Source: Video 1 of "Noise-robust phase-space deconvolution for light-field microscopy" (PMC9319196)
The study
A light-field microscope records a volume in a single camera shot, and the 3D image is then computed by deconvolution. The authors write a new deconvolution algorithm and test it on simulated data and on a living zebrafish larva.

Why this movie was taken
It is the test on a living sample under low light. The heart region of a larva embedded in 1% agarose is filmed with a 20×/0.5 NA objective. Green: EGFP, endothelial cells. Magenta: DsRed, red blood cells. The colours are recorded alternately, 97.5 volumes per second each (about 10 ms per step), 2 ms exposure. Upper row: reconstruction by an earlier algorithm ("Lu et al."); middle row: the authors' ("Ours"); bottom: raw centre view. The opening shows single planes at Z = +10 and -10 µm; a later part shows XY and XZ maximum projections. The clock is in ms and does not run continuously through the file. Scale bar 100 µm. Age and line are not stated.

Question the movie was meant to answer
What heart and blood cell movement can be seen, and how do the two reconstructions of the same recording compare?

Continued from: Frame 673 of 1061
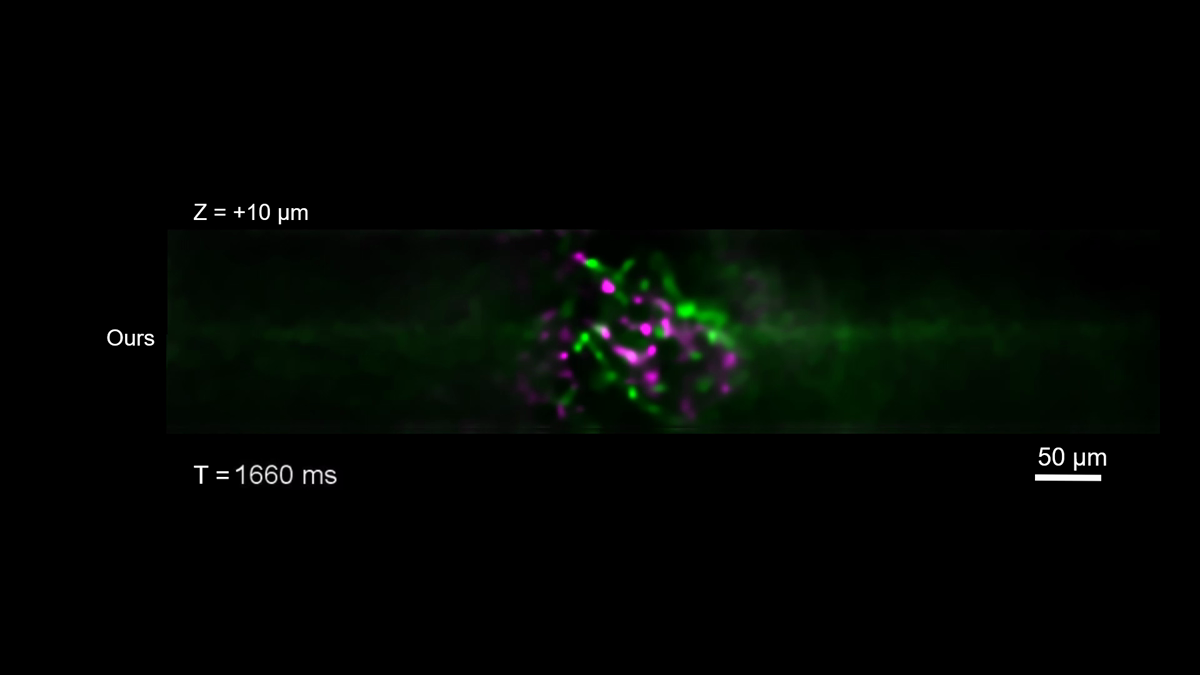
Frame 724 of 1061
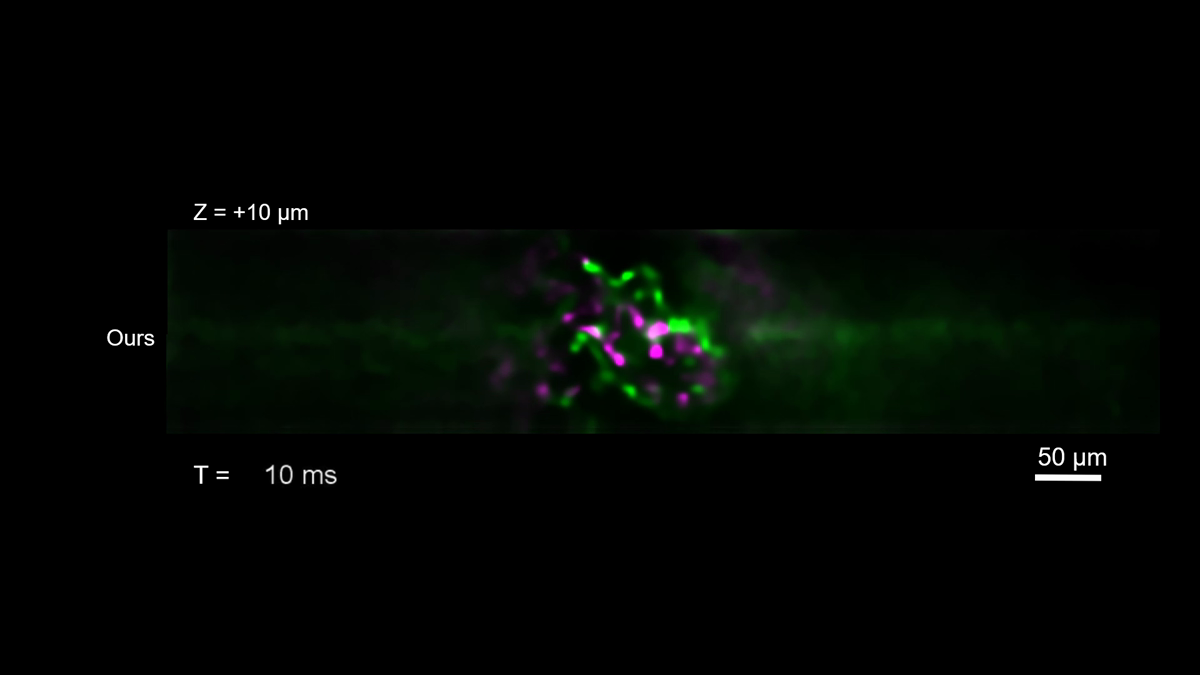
The probable atrium now finishes filling, then empties as a wave running from its inflow end toward the pool. From 1660 to 1760 ms the far lobe extends another 15 µm or so. By 1830 ms the inflow-side endocardium has drawn together, with bright red cells at the narrowing while the far part is still a round, filled mass. By 1880 ms the near walls form a single strand and only a small blood remnant is left beyond it. The pool's DsRed strengthens meanwhile, as expected if blood is pushed into the ventricle.

Contraction starting at the inflow end, where the pacemaker lies in zebrafish (PMC7914448), would give this order. An atrium emptying into a separate ventricle, the mass, which then ejects, remains possible.

Refilling is fast: by 1940 ms red cells occupy a reopened near cavity while the far lobe is still closed, and by 1980 ms they have reached the lobe. The jump of the clock to 0 and 10 ms is not a return to the opening: the lobe simply continues opening from 1980 ms, and the last volume is held.

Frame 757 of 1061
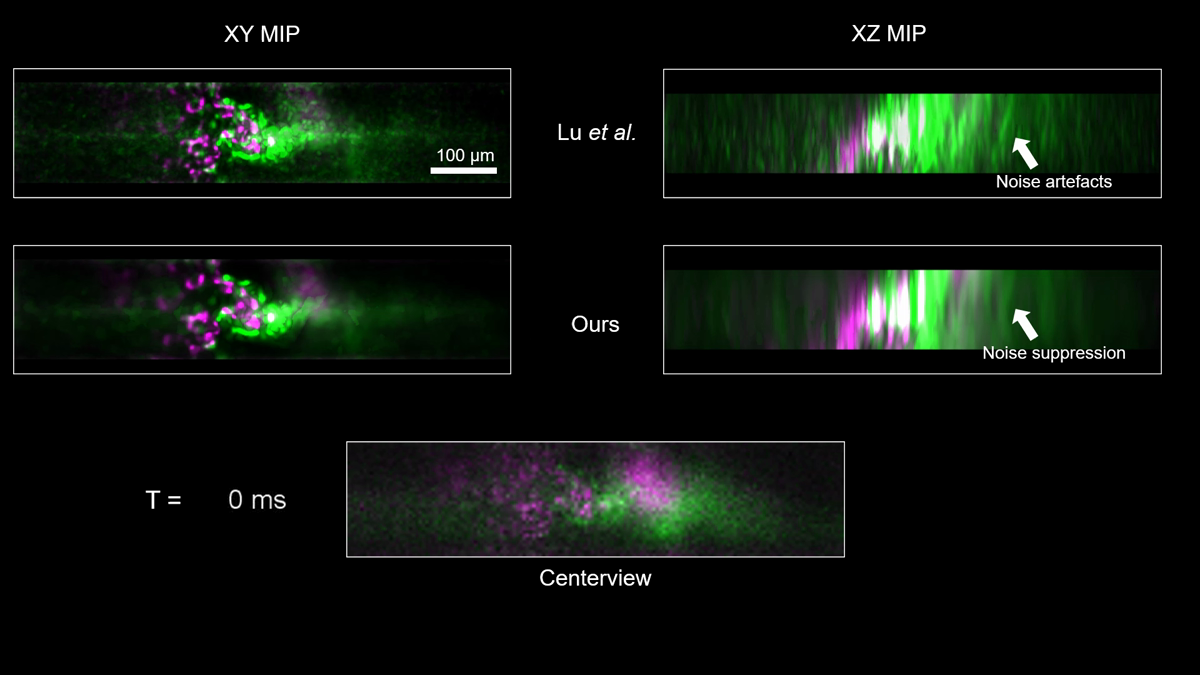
The heart shows no beat here: the movie restarts at 0 ms and now collapses the whole volume, so the gain is in depth, not time. Red cells on the presumed inflow side lie mainly toward one depth limit in the XZ projection. The DsRed of the hazy pool, at the other end of the endocardium, appears faintly near the opposite limit, clearly only in the authors' version. The blood path therefore probably tilts through the volume, and the pool may extend beyond it. This supports my earlier reading that single planes mostly miss the pool.

At this instant the pool is strong in the raw view while the nearby endocardial lobe is compact and bright, which fits a filled ventricle beside a probable atrium that has not yet distended. EGFP and DsRed overlapping in projection cannot show that cells lie within that lumen, and depth stretching hides any valve.

Streaks beyond the heart at the arrow fade in the authors' version, so they are probably not vessels.

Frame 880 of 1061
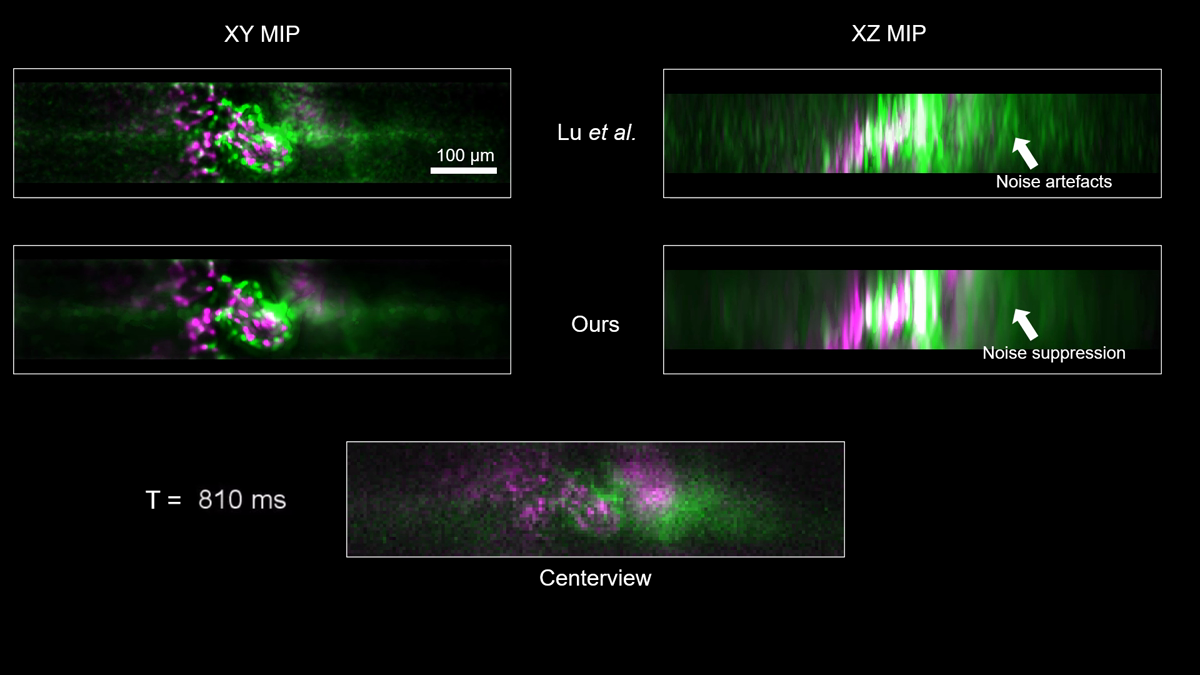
The heart completes two more beats, and the projected volume shows red cells entering from the inflow side in pulses. These cells drift toward the endocardial cavity at roughly 0.2 to 0.4 mm/s while it fills. They then halt and edge back at about 0.1 mm/s for some 40 to 80 ms as its inflow end closes. A nearby wall being pulled could contribute to that retreat, but the net drift, about 80 µm per beat, marks this side as inflow and the cavity as the probable atrium.

Matching states keep the beat near 390 ms. By 130 and 540 ms red cells have spread through the cavity and the pool is weakening. By 260 and 670 ms they pack a round mass, and the pool is lost even in the raw view, which collects light from all depths. The pool then returns beside a smaller cavity that again holds cells, so blood shifts between compartments rather than just leaving one plane.

At 670 ms a band of endocardium with little DsRed separates the mass from the inflow-side cells. It is probably the contracting inflow end, though a canal could look similar.

Inflow-side cells stay near one depth limit, while the pool reappears near the other. The mass spans nearly the whole depth, but axial blur exaggerates this. The authors' version keeps the mass bright here, so its earlier dimming was not missing blood.

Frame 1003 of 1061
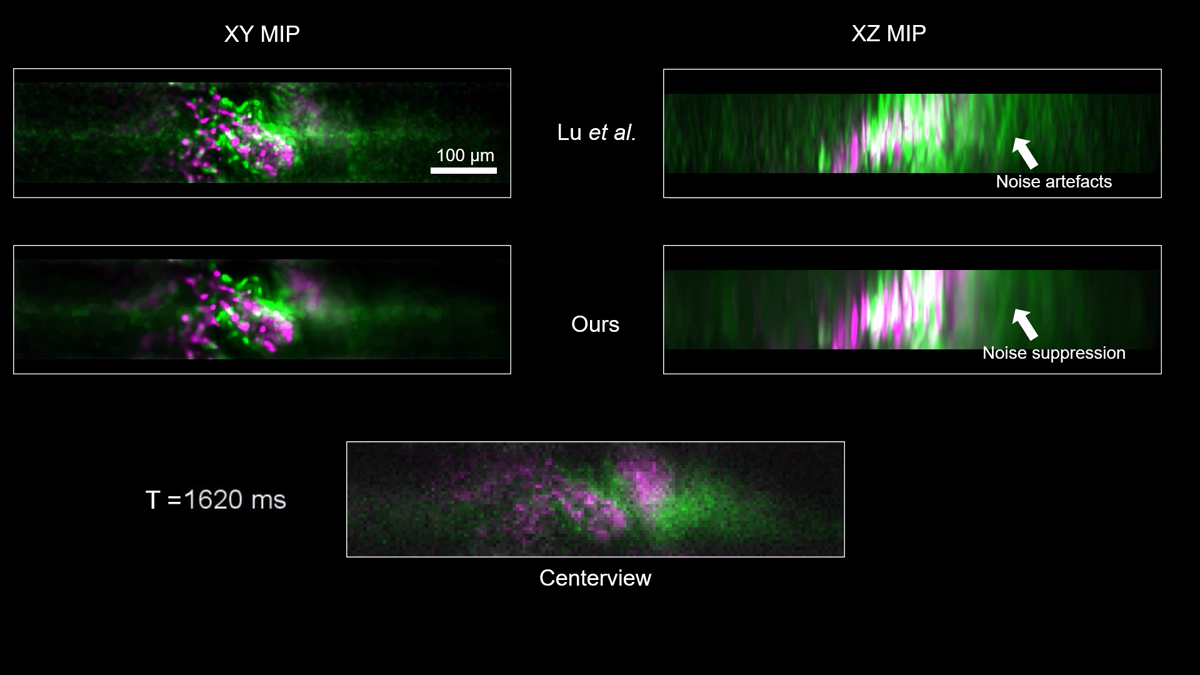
The heart completes two more beats at about 390 ms, and the depth projection shows that the inflow end of the probable atrium truly empties. By 1080 ms, and more so at 1490 ms, its endocardium draws into a strand. In XZ this is a band of EGFP with almost no DsRed at any depth, so the cells have been expelled rather than shifted out of one plane.

The 1490 ms state looks slightly later in the beat than 1080 ms. The EGFP band has widened from roughly 40 to 60 µm, the round blood mass beyond it has shrunk, and the pool is strong again. DsRed falls in the mass while it rises in the pool over about 80 ms, which fits blood passing from one to the other, as expected if contraction spreads from the inflow end and the far atrium empties last, into a ventricle. No cell is followed across and no valve is resolved, so the mass could still be a separate chamber.

By 1620 ms red cells fill the reopened cavity almost continuously from the inflow side while the pool is still strong, so refilling begins before the pool has emptied.

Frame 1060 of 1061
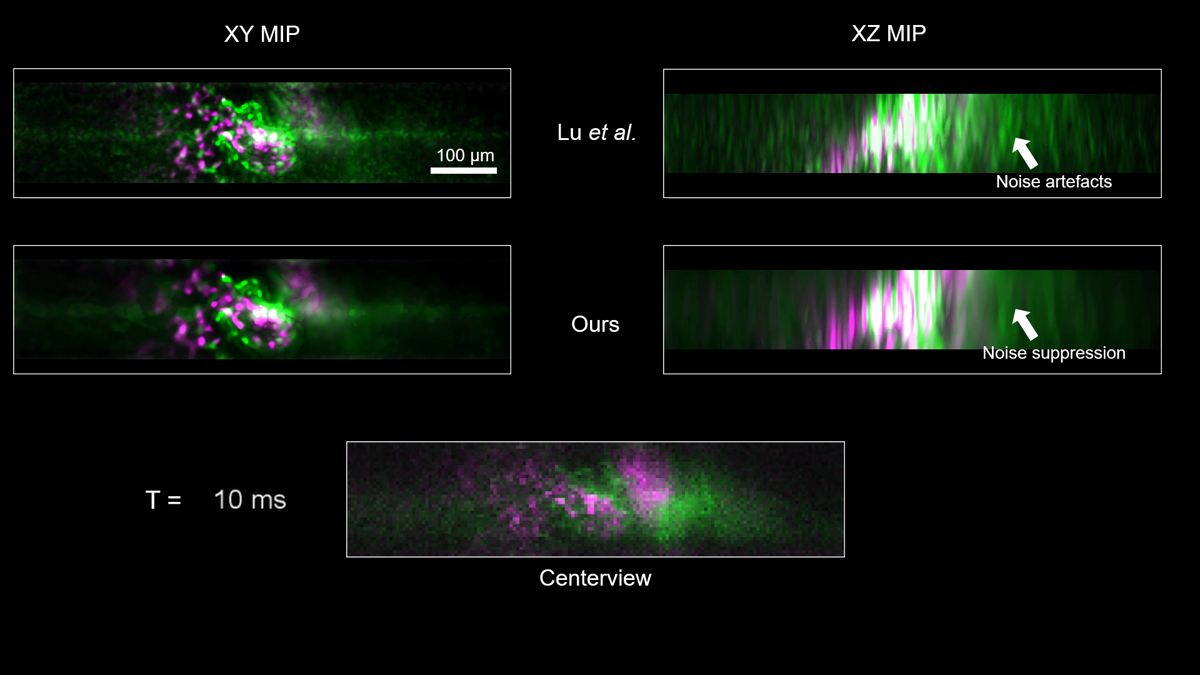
The heart completes one more exchange, and the projected volume orders its phases: the probable ventricle empties while the atrium distends, then the atrium empties and the pool refills. From 1620 to 1740 ms red cells spread through the widening endocardial cavity as the pool fades even in the raw view. By 1800 ms they pack a round far mass, already partly separated from the cells on the inflow side. Only 70 ms later the inflow end is a strand of EGFP with almost no DsRed at any depth, while the mass has shrunk and the pool has returned. Atrial emptying is therefore faster than filling, probably an active squeeze spreading from the inflow end.

By 1940 ms red cells again occupy the near cavity beside a strong pool. The final state, labelled 0 and then 10 ms, is not a replay of the opening. It follows on from 1980 ms and resembles about 1600 to 1620 ms, one beat of about 390 ms earlier, so the clock label has reset while the same steady rhythm continued.

Both algorithms recover this cycle; the authors' version shows the returning pool more clearly in depth. Neither resolves a valve or the outflow, so chamber names remain inferred.

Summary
The larval heart drives red cells (DsRed) through chambers lined by endocardium (EGFP). Similar states recur every 389 ms, or 2.6 beats per second, with no evident arrhythmia over 0 to 1980 ms. The sections show the same recording: the opening states at 0 ms match in frames 94, 409 and 757. I therefore saw about five beats repeatedly, not a dozen independent ones.

Red cells on the inflow side drift toward the endocardial cavity at roughly 0.2 to 0.4 mm/s while it fills, then edge back at about 0.1 mm/s as its inflow end closes; the net advance is about 80 µm per beat. In the best-sampled beat, the endocardial lobe opens from about 40 to 70 µm between 1550 and 1620 ms and takes in red cells, then extends until about 1800 ms while the neighbouring pool fades. By 1830 ms the inflow end narrows behind a round blood mass. By about 1880 ms its endocardium is a nearly cell-free strand, the mass has shrunk and the pool has returned. Red cells reoccupy the near cavity by 1940 ms. This fits an atrium filling as the ventricle empties, but chamber identity is inferred.

The final state, labelled 0 and then 10 ms, lies about 50 ms later in the beat than the true 0 ms and follows on from 1980 ms, so the label reset while the recording continued for its last volume.

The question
The movie answers it in large part. Wall motion, filling, emptying, rhythm and pulsed inflow are clear, with the cycle around frames 658 to 724 and its projections in frames 880 to 1060. Valves, outflow and reliable paths of single cells inside the crowded chambers are not resolved, and depth is blurred.

Both reconstructions recover the same wall and blood sequence and the same inflow direction. The authors' has about half the fine grain in the planes, suppresses streaks in XZ (frame 757) and shows the returning pool more clearly in depth (frame 1060). In single planes it dims the round mass, and whole channels drop out for one step (DsRed at 270 and 660 ms, EGFP at 960 and 1650 ms); where the earlier reconstruction is shown beside it (270, 660 and 960 ms), that one keeps the signal. Without an independent reference, smoother does not prove more accurate.

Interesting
1. The inflow end narrows before the far end empties (1760 to 1880 ms; also 1490 ms in projection). This could be atrial contraction spreading from the pacemaker, which lies at the venous pole in zebrafish (PMC7914448). Moderately sure; two chambers contracting in turn could look similar. Imaging a myocardial calcium or voltage reporter with the endocardium would test it.

2. Red cells re-enter the near cavity while the pool is still strong (1620 and 1940 ms), and the inflow-side cells retreat a few micrometres each time the inflow end closes. Elastic recoil of the wall or venous pressure may refill the atrium, and the retreat may be slight backflow or tissue being pulled. Sure of the overlap and the retreat, unsure of their causes. Tracking cells and vessel wall together at the inlet would test this.

3. The endocardium folds into a strand and reopens every beat, with the largest excursion at the lobe. Such strain could be a mechanical signal to endocardial cells, or the lining may simply unfold. The deformation is clear, its role a guess. Tracking labelled nuclei and membranes, then reversibly stopping contraction while following klf2a, a flow-responsive gene in zebrafish endocardium (PMC4894956), would help separate these.

